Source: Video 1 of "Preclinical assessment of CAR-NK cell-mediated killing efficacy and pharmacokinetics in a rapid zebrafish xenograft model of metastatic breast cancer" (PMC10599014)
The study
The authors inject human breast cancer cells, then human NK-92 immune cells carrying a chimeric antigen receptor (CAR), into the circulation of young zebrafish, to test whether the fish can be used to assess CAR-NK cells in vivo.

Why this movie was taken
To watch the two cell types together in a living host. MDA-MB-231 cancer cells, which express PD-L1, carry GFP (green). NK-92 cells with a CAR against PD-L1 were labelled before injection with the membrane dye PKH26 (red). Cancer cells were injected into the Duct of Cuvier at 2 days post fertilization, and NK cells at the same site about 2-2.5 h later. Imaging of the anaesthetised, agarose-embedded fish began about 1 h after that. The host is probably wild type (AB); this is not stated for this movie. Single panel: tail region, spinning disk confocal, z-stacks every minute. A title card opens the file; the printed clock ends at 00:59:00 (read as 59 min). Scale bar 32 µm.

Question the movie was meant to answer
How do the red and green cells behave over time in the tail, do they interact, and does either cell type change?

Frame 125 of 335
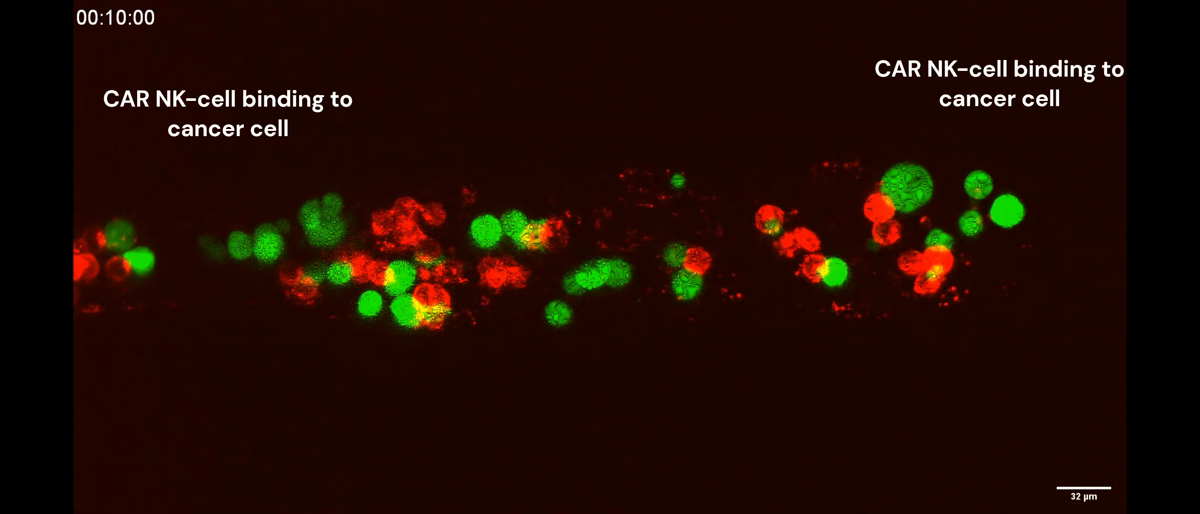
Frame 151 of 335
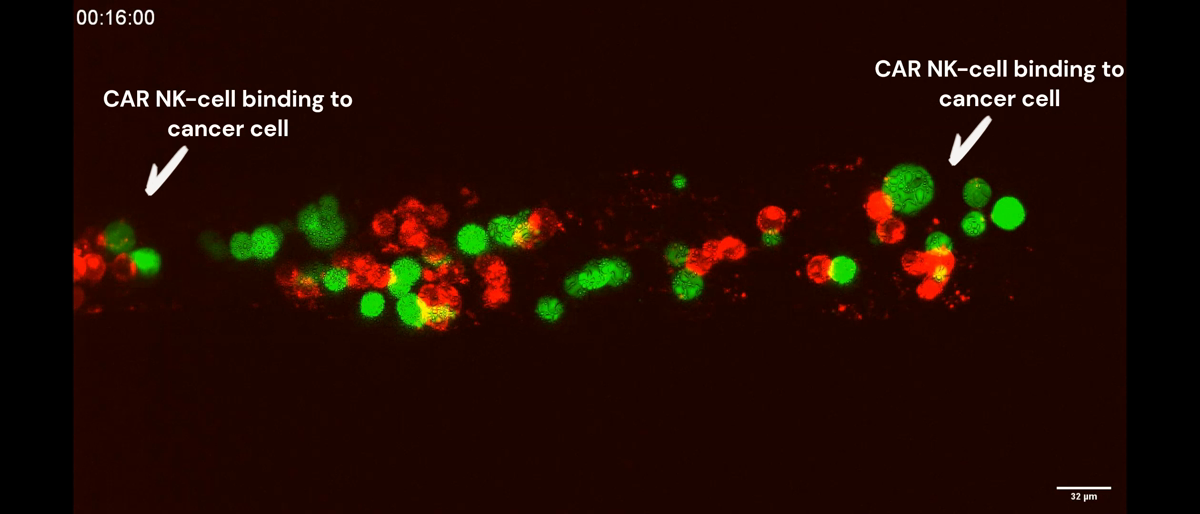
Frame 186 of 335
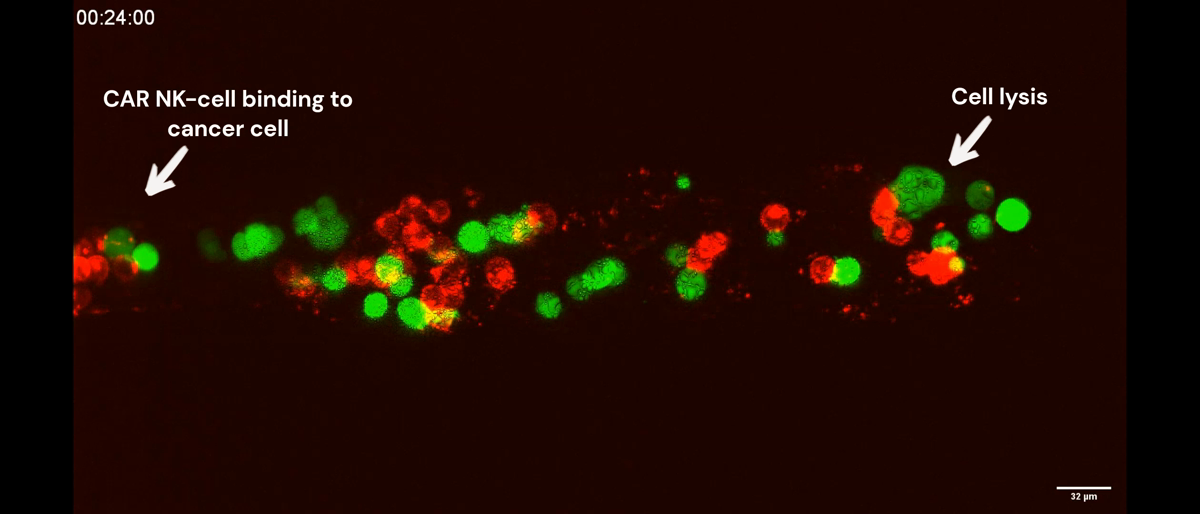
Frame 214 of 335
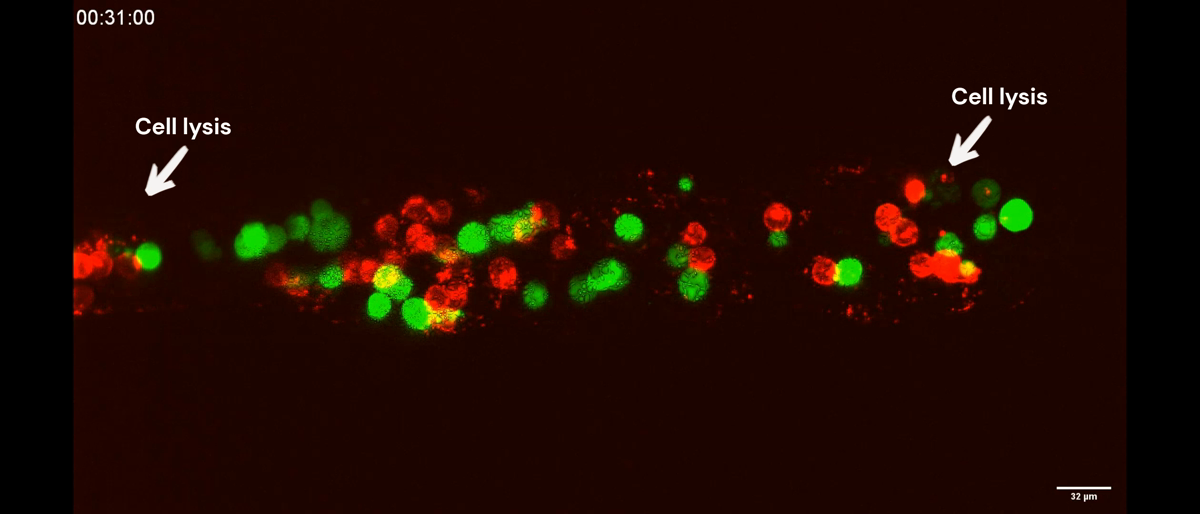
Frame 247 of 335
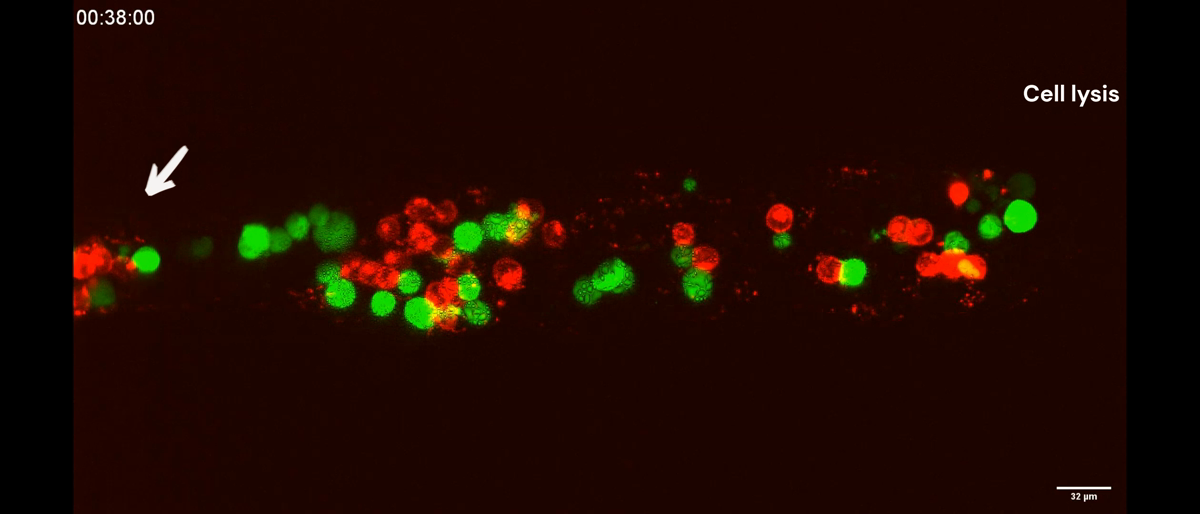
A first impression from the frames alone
The slowly fading cancer cell carries a PKH26 speck from the start, although no whole NK cell touches it. Frames: an orange speck lies on this cell by about 12 min and stays within its outline through 36 min, while GFP drains smoothly and the cell stays round at nearly the same diameter. At 38 min a similar speck lies at the cell's edge or just outside it. Earlier notes mention the speck only at 31 min, so they missed that it was there near the onset of fading. Established: NK cells and killer T cells can leave membrane or lytic particles on targets, and released particles carrying perforin and granzymes can kill without the whole cell. Inference: an NK cell may have hit this target before imaging and left, or a shed particle may have caused a slow leak. Against this, the neighbouring cancer cell also shows small specks at its edge early on and keeps its GFP, so a speck is not sufficient. Depth overlap is possible.

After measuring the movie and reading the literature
A red speck does not explain the fading
One cancer cell slowly lost its green protein while a speck of immune-cell dye lay over it with no whole immune cell touching, but only 1 of 3 speck-bearing cells faded and 1 of 3 speck-free ones did too, so the speck cannot be called the cause.

Was a slowly dying cancer cell, with no immune cell on it, killed or marked by a speck of immune-cell membrane? The tests that would decide this cannot be run: there is no z-stack, no NK-free movie and nothing before 0 min. The case is one cell in one fish.

What is seen. Red signal lies within the cell's outline at 27 of 27 time points, 10 to 36 min, and the source figure shows specks over it at 0 min, when it still looks as green as its neighbour. GFP then falls smoothly with a time constant of about 20 min, the outline holds, and neighbours keep their GFP. No whole red cell touches it. Between 36 and 37 min the cell shifts and the speck ends at its edge, then outside.

Is the speck on the cell? Undecided. Red fragments are common here: 25% of cell-sized discs hold one as bright at a single time. But only 5.9 to 11.3% hold red at all 27 time points, which leans towards some loose association. The speck wanders about 4 px a minute and its steps do not correlate with the cell's, but the same test gives inconsistent answers on two other specks, so it proves nothing.

Does a speck predict death? Not in the few cells that can be followed. Of three speck-bearing cells one faded, the target itself. Of three speck-free bodies without NK contact one faded, a small body that may be a fragment or may be moving in depth. These numbers cannot exclude an effect; they show that a speck is not sufficient and suggest that it is not necessary. Cancer cells also die here without immune cells: Fig 3C shows about half lost in a day.

Mechanism is untested. Attack particles fit poorly, since NK-secreted perforin did not associate with a lipid dye and the particles are about 0.2 micrometres. Dyed vesicles, or an earlier hit whose damage outlasted contact as known for killer T cells, remain possible.

The paper pictures the cell and specks in Fig 5B without comment, and the last 'Cell lysis' arrow ends just above it with no contact marked. Video 2 and Fig 6 give no matching case.

Verdict: a real, persistent overlap on a leaking cell. That the speck caused or records the killing is not supported. The useful remnant is a caution: the event labelled lysis was not seen to follow NK contact in this movie.

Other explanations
1. An NK cell hit the target before imaging, left a membrane fragment and moved on (about 22%). For: specks at 0 min before obvious fading; 27 of 27 persistence, seen in only 5.9-11.3% of control discs; damage that outlasts CTL contact is known. Against: no contact seen; speck wanders and parts from the cell; 2 of 3 speck-bearing cells did not fade.
2. The speck is a shed killing particle causing the leak (about 5%). For: purified NK vesicles kill MDA-MB-231 at high dose. Against: 2 of 3 speck-bearing cells keep GFP; NK-secreted perforin did not associate with the lipid dye DiD and SMAPs are about 210 nm (extending this to PKH26 is inference). It does not exclude dyed NK vesicles.
3. Focus drift as the main cause of fading (about 8%). For: after 37-38 min the ghost blurs. Against: smooth exponential with a sharp outline 12-32 min.
4. Bleaching or scaling: excluded as sole cause by stable neighbours.
5. GFP bleed-through: excluded; red does not fall with GFP, and a speck is seen outside the cell.

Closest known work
Nearest: PMC8410835 (passages read): CTL contacts leave perforin-dependent damage that outlasts or accumulates across contacts (recovery median 49 min). Same: death may follow a departed killer. Differs: CTLs, reporters, contacts actually seen. What would be new here is CAR-NK, zebrafish and a left-behind fragment, and none of that is demonstrated as causal.
PMC7519227 (passages read): NK cells leave vesicles and SMAPs of about 210 nm on surfaces; perforin not with DiD. Differs: plates, no slow target leak.
PMC13165227 (passages read): NK vesicles kill triple-negative breast lines including MDA-MB-231 in culture within 5 h.
PMC7139560 (passages read): CAR T cells in zebrafish tail, population counts at 12 min intervals.
Not opened, titles and openings only: PMC12575305, PMC8231098 (trogocytosis), PMC7505973 (SMAP).

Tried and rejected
Step correlation as proof that the speck is detached: rejected, because two comparison specks gave inconsistent values. The single-time null of 25% as proof of coincidence: replaced by the persistence null, which is less favourable to coincidence. Circle fits after 37 min locked on debris or the bright neighbour and are not used. Threshold track of the target fails after about 34 min. Track of cell x558 was lost at 34 min. Cells c680u, c775, c145 and c340 overlap NK or other cells, and the bright cell, c370, c488 and c840 are clipped in green; none is counted. The bright cell does carry a speck from about 30 min and shows no fall, but clipping would hide one.

